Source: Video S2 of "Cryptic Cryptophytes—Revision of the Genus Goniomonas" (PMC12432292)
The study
The authors isolate goniomonads, small colourless, bacteria-eating cryptophyte flagellates with two flagella, from freshwater, brackish and marine sites. They grow them as single-strain cultures fed with bacteria, and compare them by light microscopy, scanning electron microscopy and 18S rDNA sequences.

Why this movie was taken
It appears to be part of the light-microscopic description of living cells. The caption gives only the video number, so the strain, species and habitat of the cell are unknown. The methods describe live cultures in Petri dishes with coverslips, filmed on an inverted microscope with a 100x oil objective and differential interference contrast (DIC); earlier recordings used video contrast enhancement. The image is greyscale, with no fluorescent marker: light and dark edges are DIC relief, not a signal. It is a single view inside a black border, with one cell right of centre. No treatment is mentioned. No clock or scale bar is visible and the frame interval is not stated; cells in the study are roughly 3 to 12 µm long.

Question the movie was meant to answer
What does a living goniomonad cell look like, and what do the cell and its surroundings do during the recording?

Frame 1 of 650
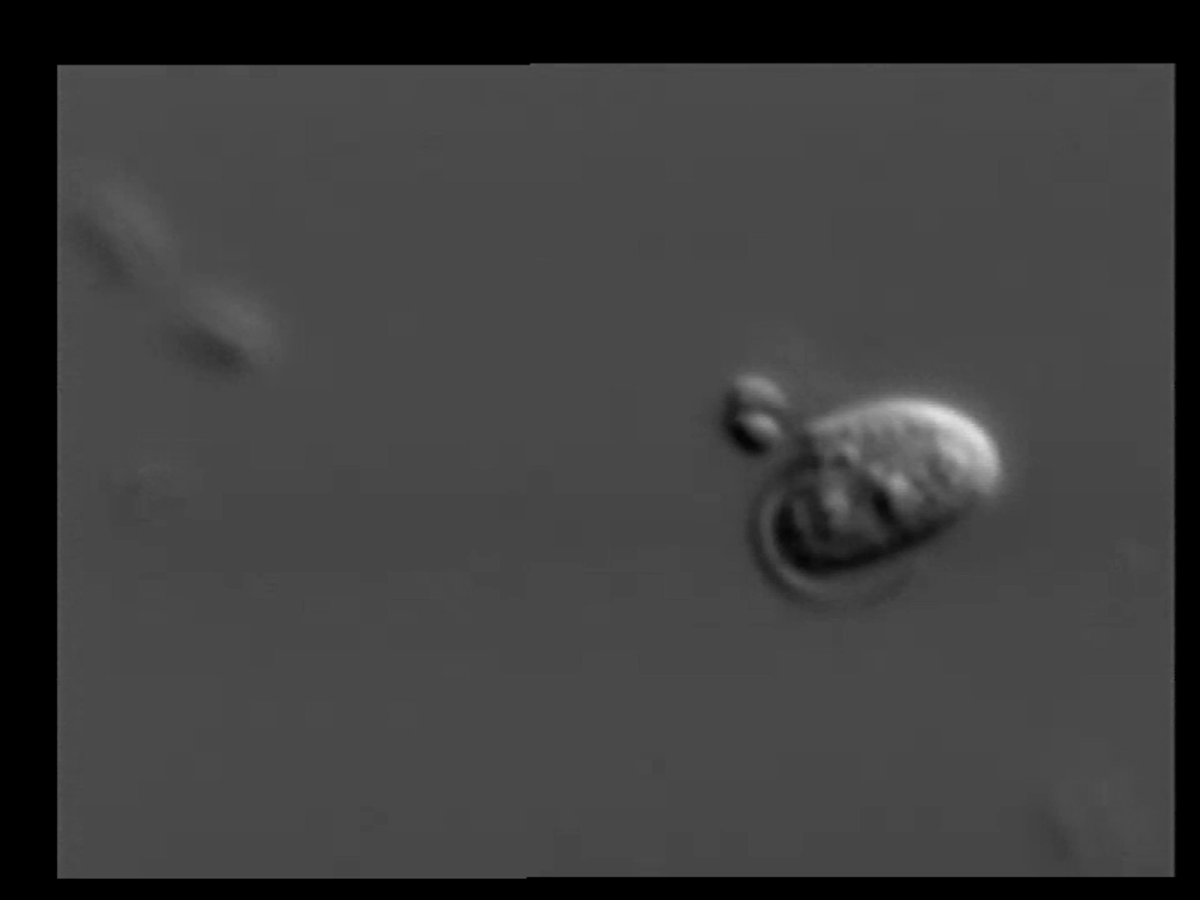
The cell is a goniomonad, a colourless cryptophyte that lives by engulfing bacteria instead of photosynthesising. In other studies of the genus, the cell is flattened and stiffened by a periplast of protein plates. Two flagella arise near one corner of an obliquely cut front end, where bacteria are taken in, and a band of ejectisomes, organelles that discharge coiled ribbons, lies just behind it. The flagella drive swimming or gliding and can bring prey within reach. With no treatment applied, the recording asks how a living cell is built and how it behaves among its food.

Here the cell is intact, with a smooth, firm outline and one evenly rounded end, probably the rear. The broader opposite end is probably the front, and the ridges inside it could be the ejectisome band or the edge of the feeding depression. The granular cytoplasm probably holds food vacuoles and the nucleus, but none can be identified with confidence. Two small rounded bodies sit together at one corner of the presumed front; they are probably bacteria, perhaps a dividing pair, and nothing yet shows that they are being captured. Neither flagellum is clearly resolved, and the arc around the broad end may be only an optical fringe. A single frame cannot show whether the cell is swimming or attached.

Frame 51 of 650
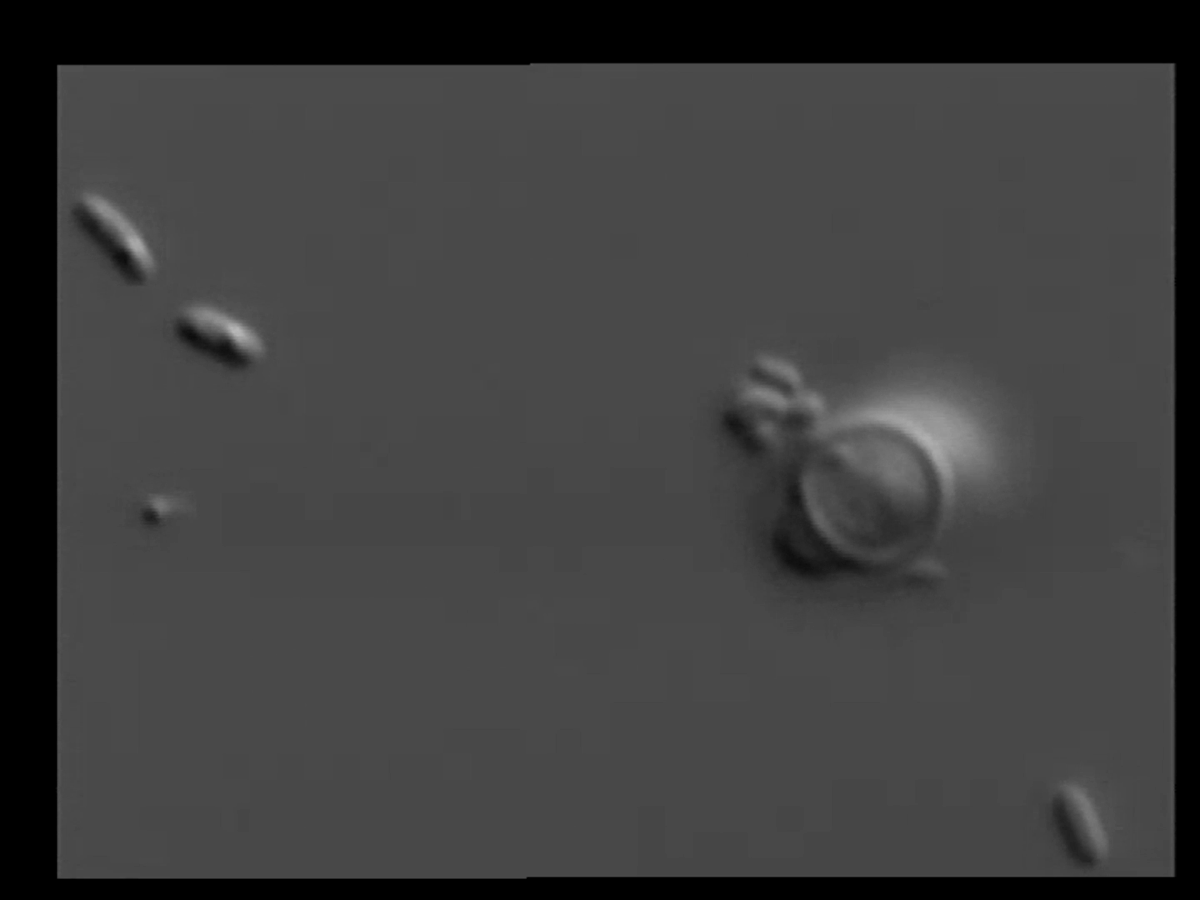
The goniomonad stays in place while the focus shifts to another depth, so its apparent rounding is not a real change of shape. Rod-shaped bacteria far from the cell sharpen as its rear blurs, and they keep their positions, probably because they rest on the glass. The circular rim that emerges within the cell's outline could be its face near the glass, a rounded body lying there or a defocus outline; nothing shows a vacuole forming.

The arc I suspected was an optical fringe now looks more like a flagellum. It resolves as a curved thread around the broad end with a free tip beside the cell, supporting that end as the front. Its tip remains visible near the bacteria's plane, so it probably bends toward the surface, though a beat cannot be followed.

The presumed bacterial pair belongs to a larger clump spanning several depths, with no capture visible. One tiny particle jiggles locally, probably by Brownian motion or as a tethered bacterium.

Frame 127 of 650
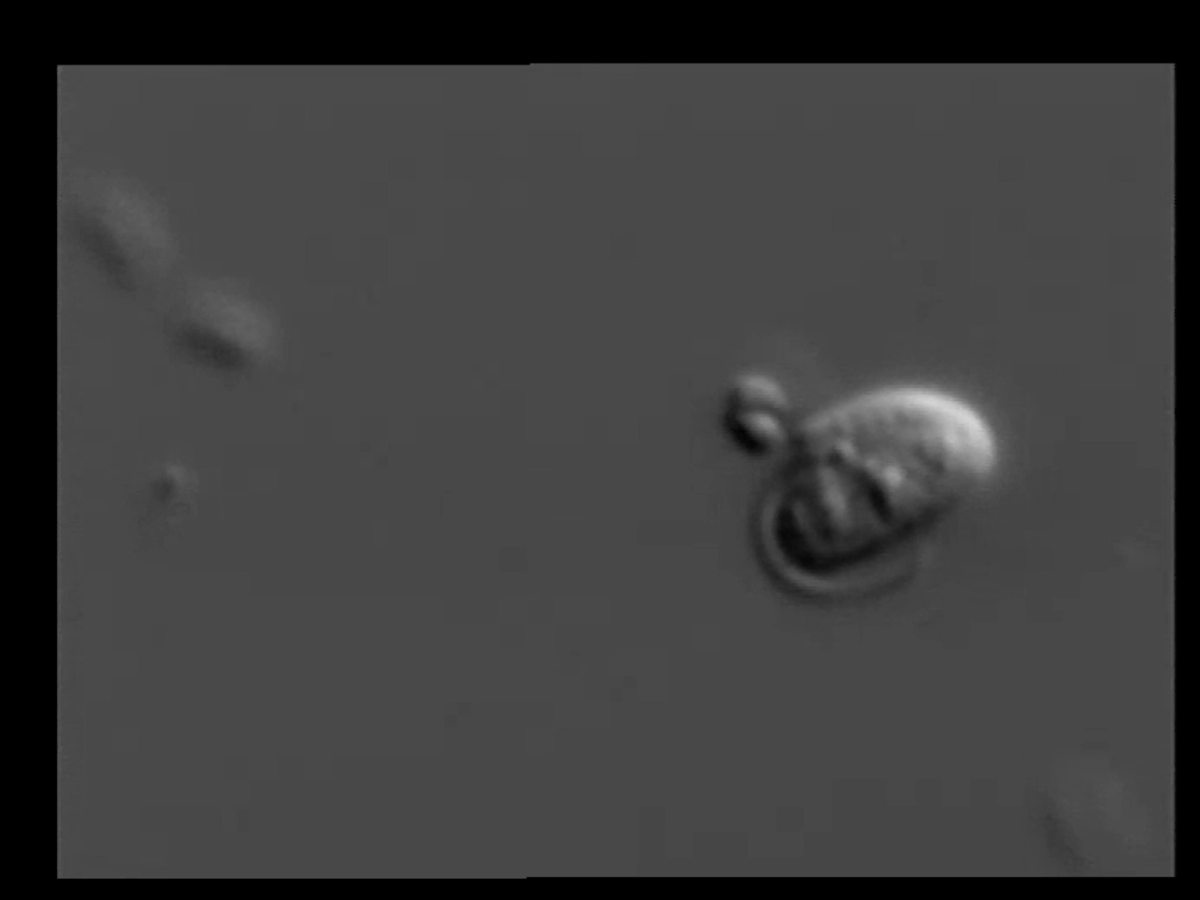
The goniomonad holds its position and body shape as the focus climbs from the glass back through the cell, while the flagellum beside it does not stay still. Its granular rear and oblique internal ridge return as the surface bacteria blur. The circular rim vanishes in the process, so it belongs to the lower part of the cell, as its underside, a rounded body there or a defocused outline; a vacuole low in the cell would also fade this way.

The curved thread around the front is very probably a flagellum. On the way down it ended in a free tip beside the cell, yet when the focus passes the same depth again on the way up, the tip and most of the thread are missing while the cell body looks the same. The thread then reappears over a few frames with a new, shorter course. An optical fringe should depend on focus alone, whereas a flagellum can lift, bend and settle. In another cell filmed for this study, a similar thread with a free tip curves round the front, and in a third, two flagella arise at one front corner and arch across it.

The bacterial clump is layered: several rods lie near the glass, and the rounded pair sits higher, beside the cell's front corner. Neither pair nor rods visibly enter the cell. The tiny particle shifts only slightly, consistent with Brownian motion or tethering.

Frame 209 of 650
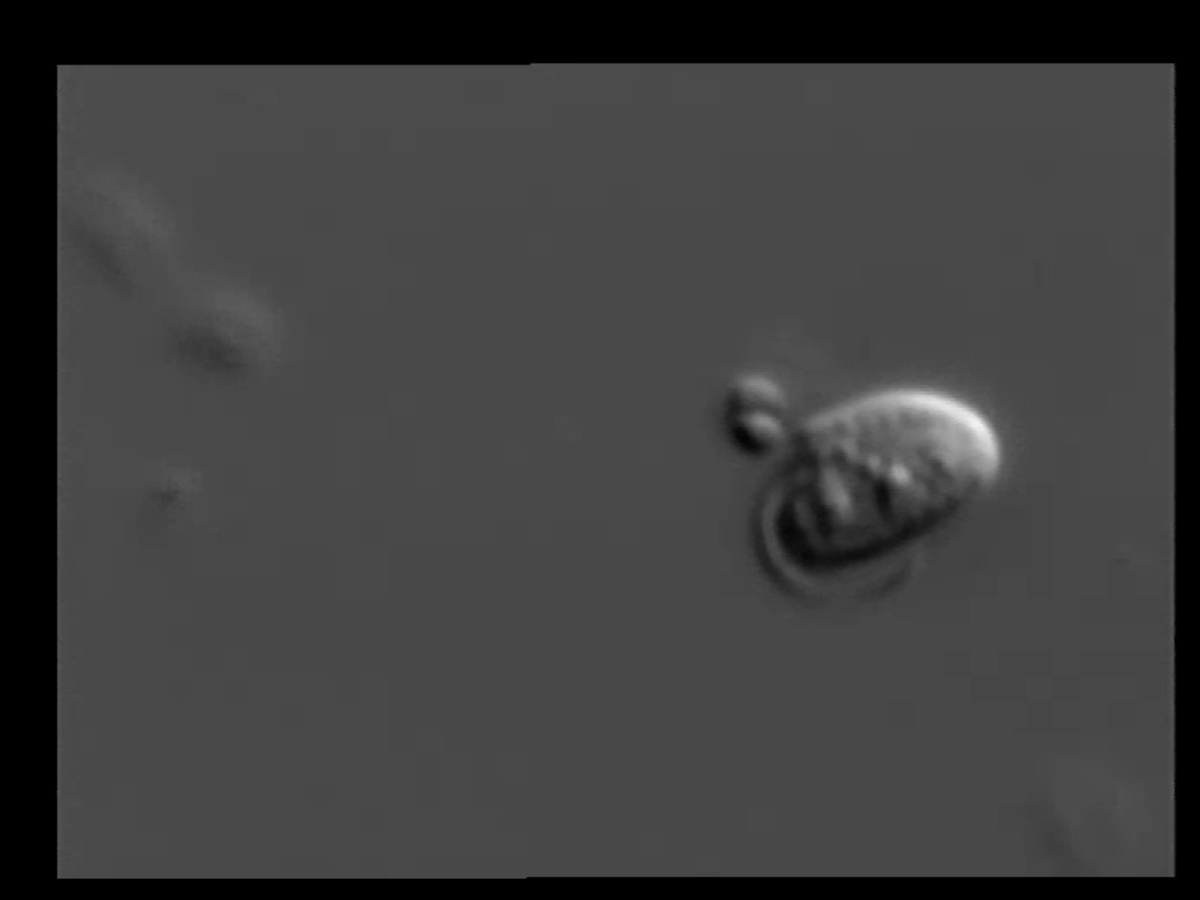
The goniomonad's body stays put and visibly neither swims, feeds nor changes shape, but its flagellum flicks beside it. Soon after the interval begins, the curved thread around the front breaks into interlace streaks and shifts its course over a few frames, while the cell outline next to it shows none. Movement confined to the thread is what a flagellum would give and a focus fringe would not. It moves only briefly and then lies still again, so the cell is resting with a living, mostly quiet flagellum; whether the stroke serves feeding or attachment is not shown.

The focus first dips toward the glass, where the bacteria sharpen, then rises higher into the cell. The thread is more continuous near the glass and breaks up as the rear sharpens, so the middle of the flagellum lies lower than its two ends or is bending away. Its rear margin becomes crisp at this level, and a row of small granules stands out obliquely across the mid-cell, continuing back from the front corner. These granules were partly visible before, so the cell has not just made them. They could be ejectisomes or storage or digestive granules, but the oblique line is not enough to identify the ejectisome band.

The bacterial pair remains outside the front corner. The tiny particle wanders by a small fraction of the cell's length and drifts in and out of focus, so it may be tethered or simply jiggling nearby.

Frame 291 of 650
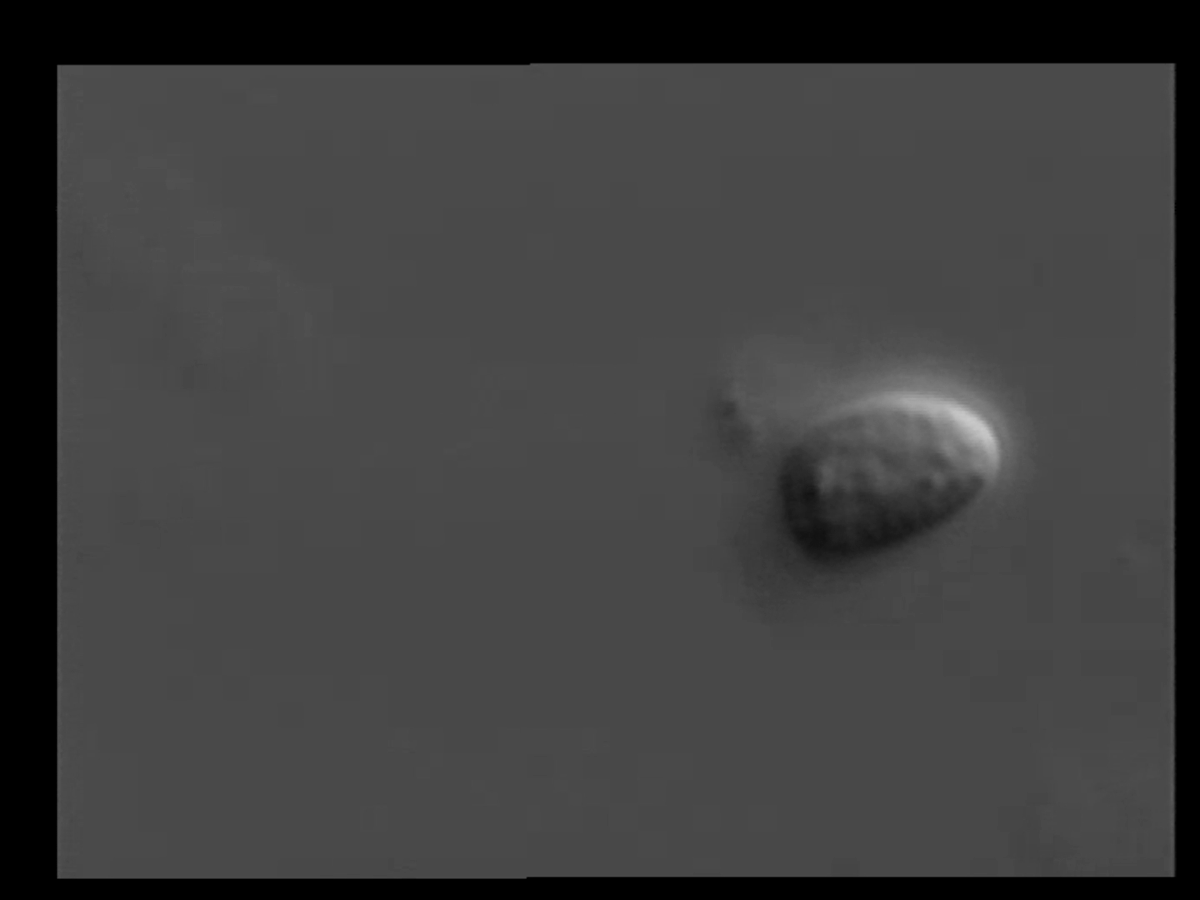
The goniomonad stays still and keeps its shape as the focus climbs to its upper side, revealing its best candidate yet for the ejectisome band. Partway up, a beaded ridge with a dark groove in front of it crosses the cell just behind the blunt front, roughly parallel to that edge. In other goniomonads, large ejectisomes line up in this position, and another cell filmed for this study shows a similar beaded bar just behind the front, beneath its arching flagella. The beads are therefore probably individual ejectisomes, although a fold bordering the feeding depression could look similar. The mid-cell granule row I considered earlier is now a weaker candidate and more likely consists of storage or digestive granules. The ridge fades as the focus passes above it, with no sign of discharge.

At the highest level, the cell looks finely bumpy, from surface relief or granules just beneath. The curved flagellum fades and the bacterial pair blurs, placing both below the cell's upper side. Faint streaks along the flagellum's path as it fades suggest that it moves again, though refocusing makes this uncertain. The pair shows no sign of being captured.

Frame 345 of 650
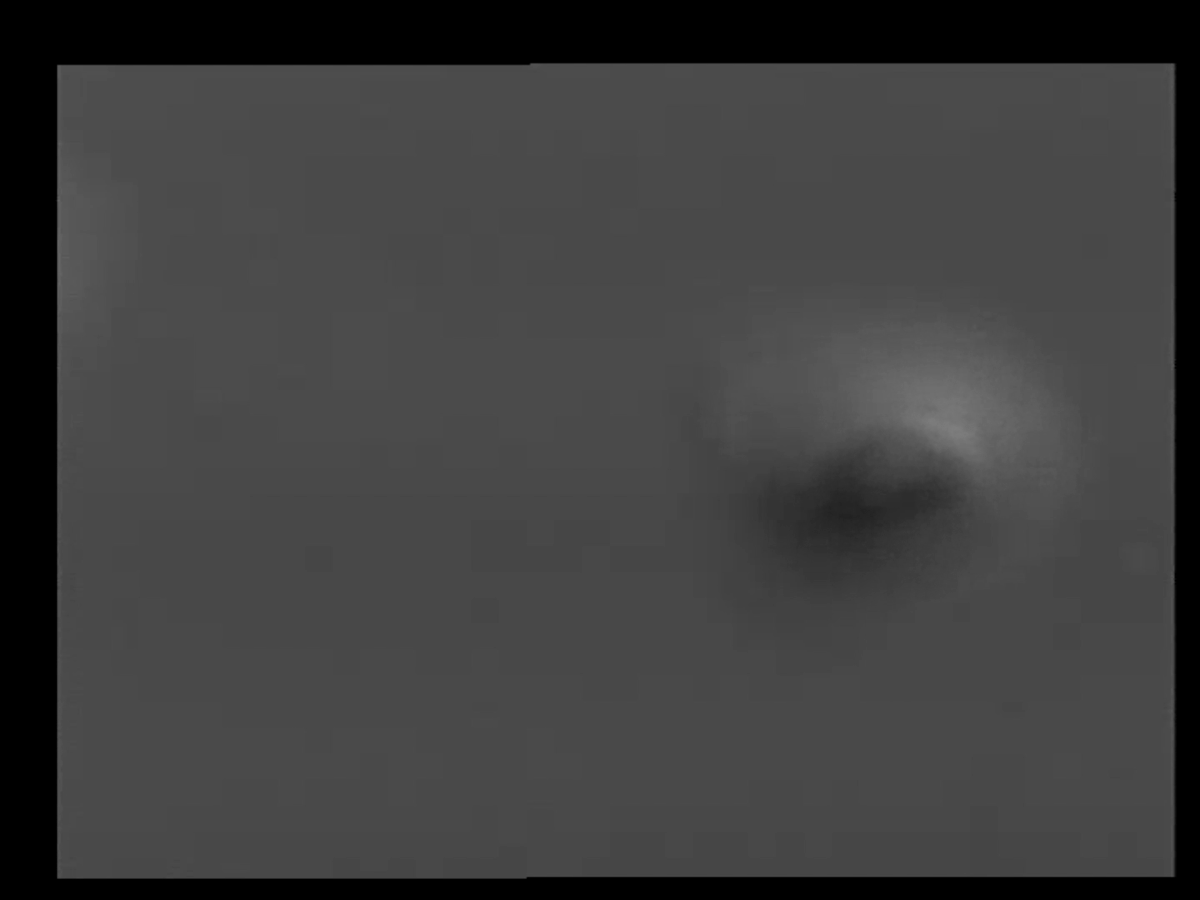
The goniomonad still holds its place while the focus climbs out through its upper side into the water above, so its apparent shrinking is neither contraction nor lysis. Its blunt front dissolves first, while the rear margin and a central patch of the bumpy surface stay sharp longer. The cell's upper side is therefore probably domed and higher toward the rear, with the front sloping down toward the glass. That posture would keep the feeding end close to surface bacteria, consistent with a low-lying flagellum, although a body that is simply thicker at the rear would look similar.

The surface bumps fade with the upper face, fitting relief or granules just beneath it. No flagellum comes into view above the cell, but a fast-beating one could go unresolved.

At the end, a diffuse glow appears at the far edge of the field, away from the front. It may be another cell arriving at a different depth, but it is too blurred to identify.

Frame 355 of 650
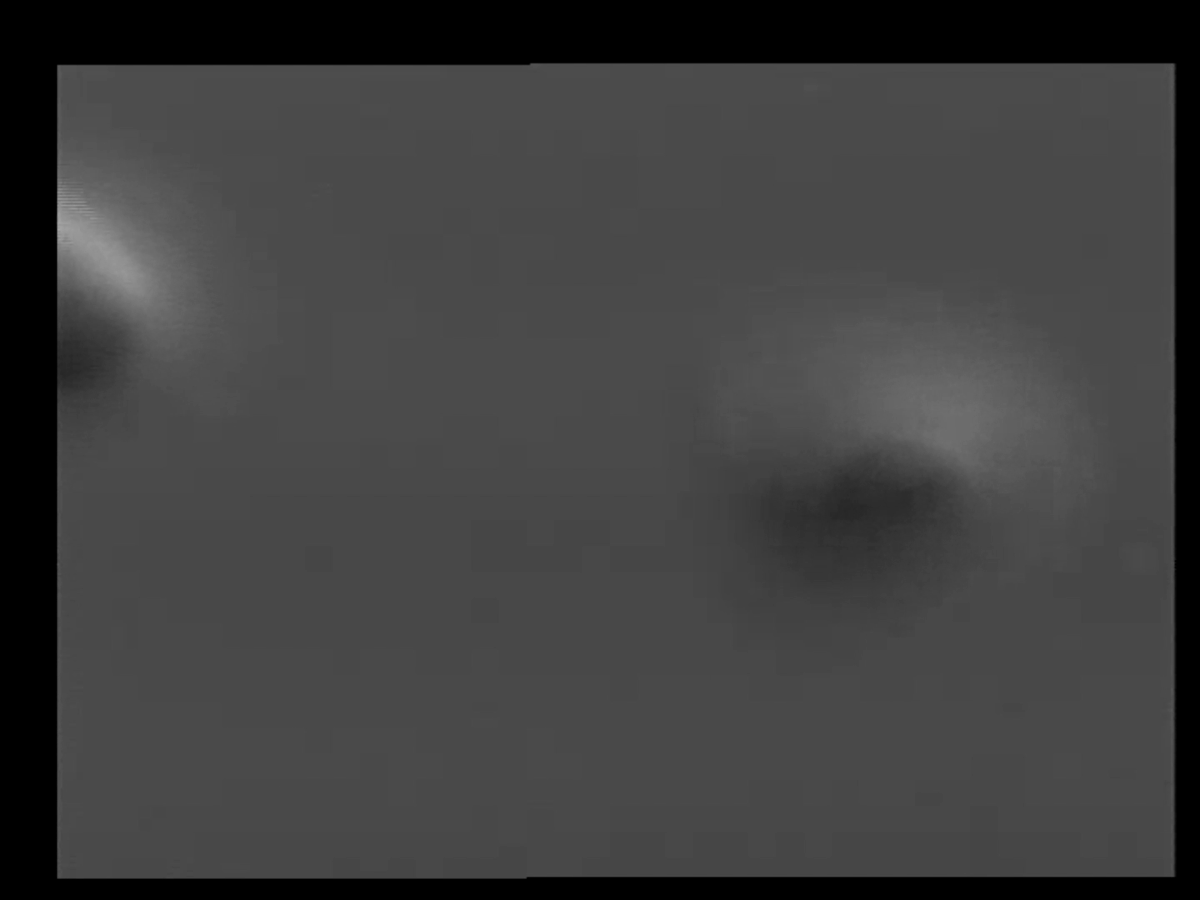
A second body, probably another goniomonad, moves into the field from the side away from the resident's front. The diffuse glow I noted earlier becomes a broad, curved edge with strong relief, much too large for a single bacterium in this single-flagellate culture. Its edge advances quickly at first and then almost halts, which suits an actively swimming cell slowing or turning better than steady drift, although a current or a drifting clump cannot be excluded. Focus alone would not carry the edge inward.

The newcomer shows stronger edge contrast than the resident cell, so it is probably swimming in the water above the glass, closer to the present focal level. Its flagella are not resolved, and most of its body remains out of view, so its front and rear cannot be told apart.

The resident stays in place and fades slightly further as focus leaves its upper side. It shows no visible response to the arrival, and the two cells remain well apart.

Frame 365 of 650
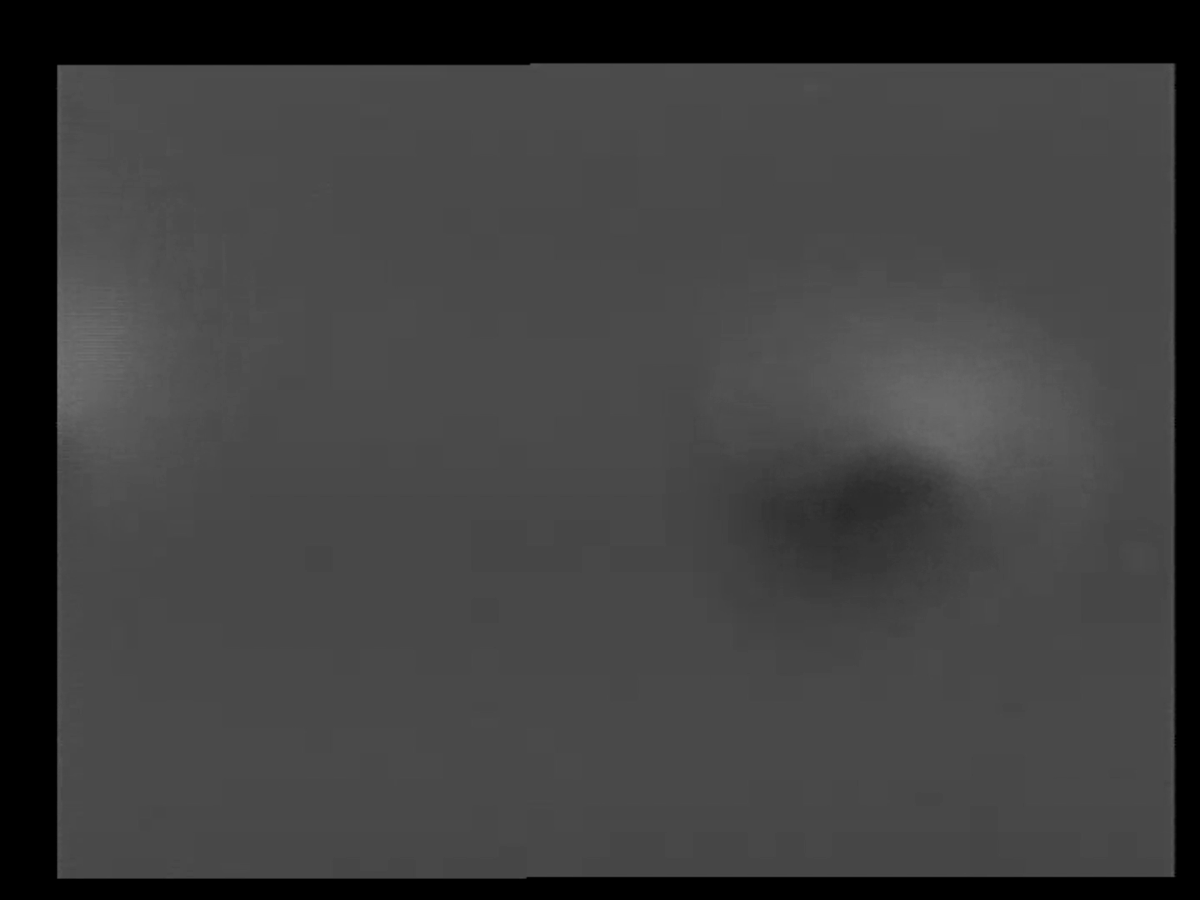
The second body, probably a swimming goniomonad, turns away instead of approaching the resident. Its leading edge is still crisp at first and swings to a steeper angle, then blurs, slides along the field boundary and fades to a weak glow. The resident barely softens over the same interval, so refocusing cannot account for most of this loss of sharpness; the newcomer itself probably changes depth while withdrawing from view. Interlace streaks along its edge also point to rapid motion.

An advance, a short pause and a change of course suit a flagellate steering itself better than the steady drift of a clump, so the near-halt I noted earlier was probably the start of a turn. The swing of the edge could be the flattened body rolling or its whole path curving. Flagella remain unresolved, and an eddy could still carry a passive body this way.

The resident holds its place with no visible response, and the two never come close to contact.

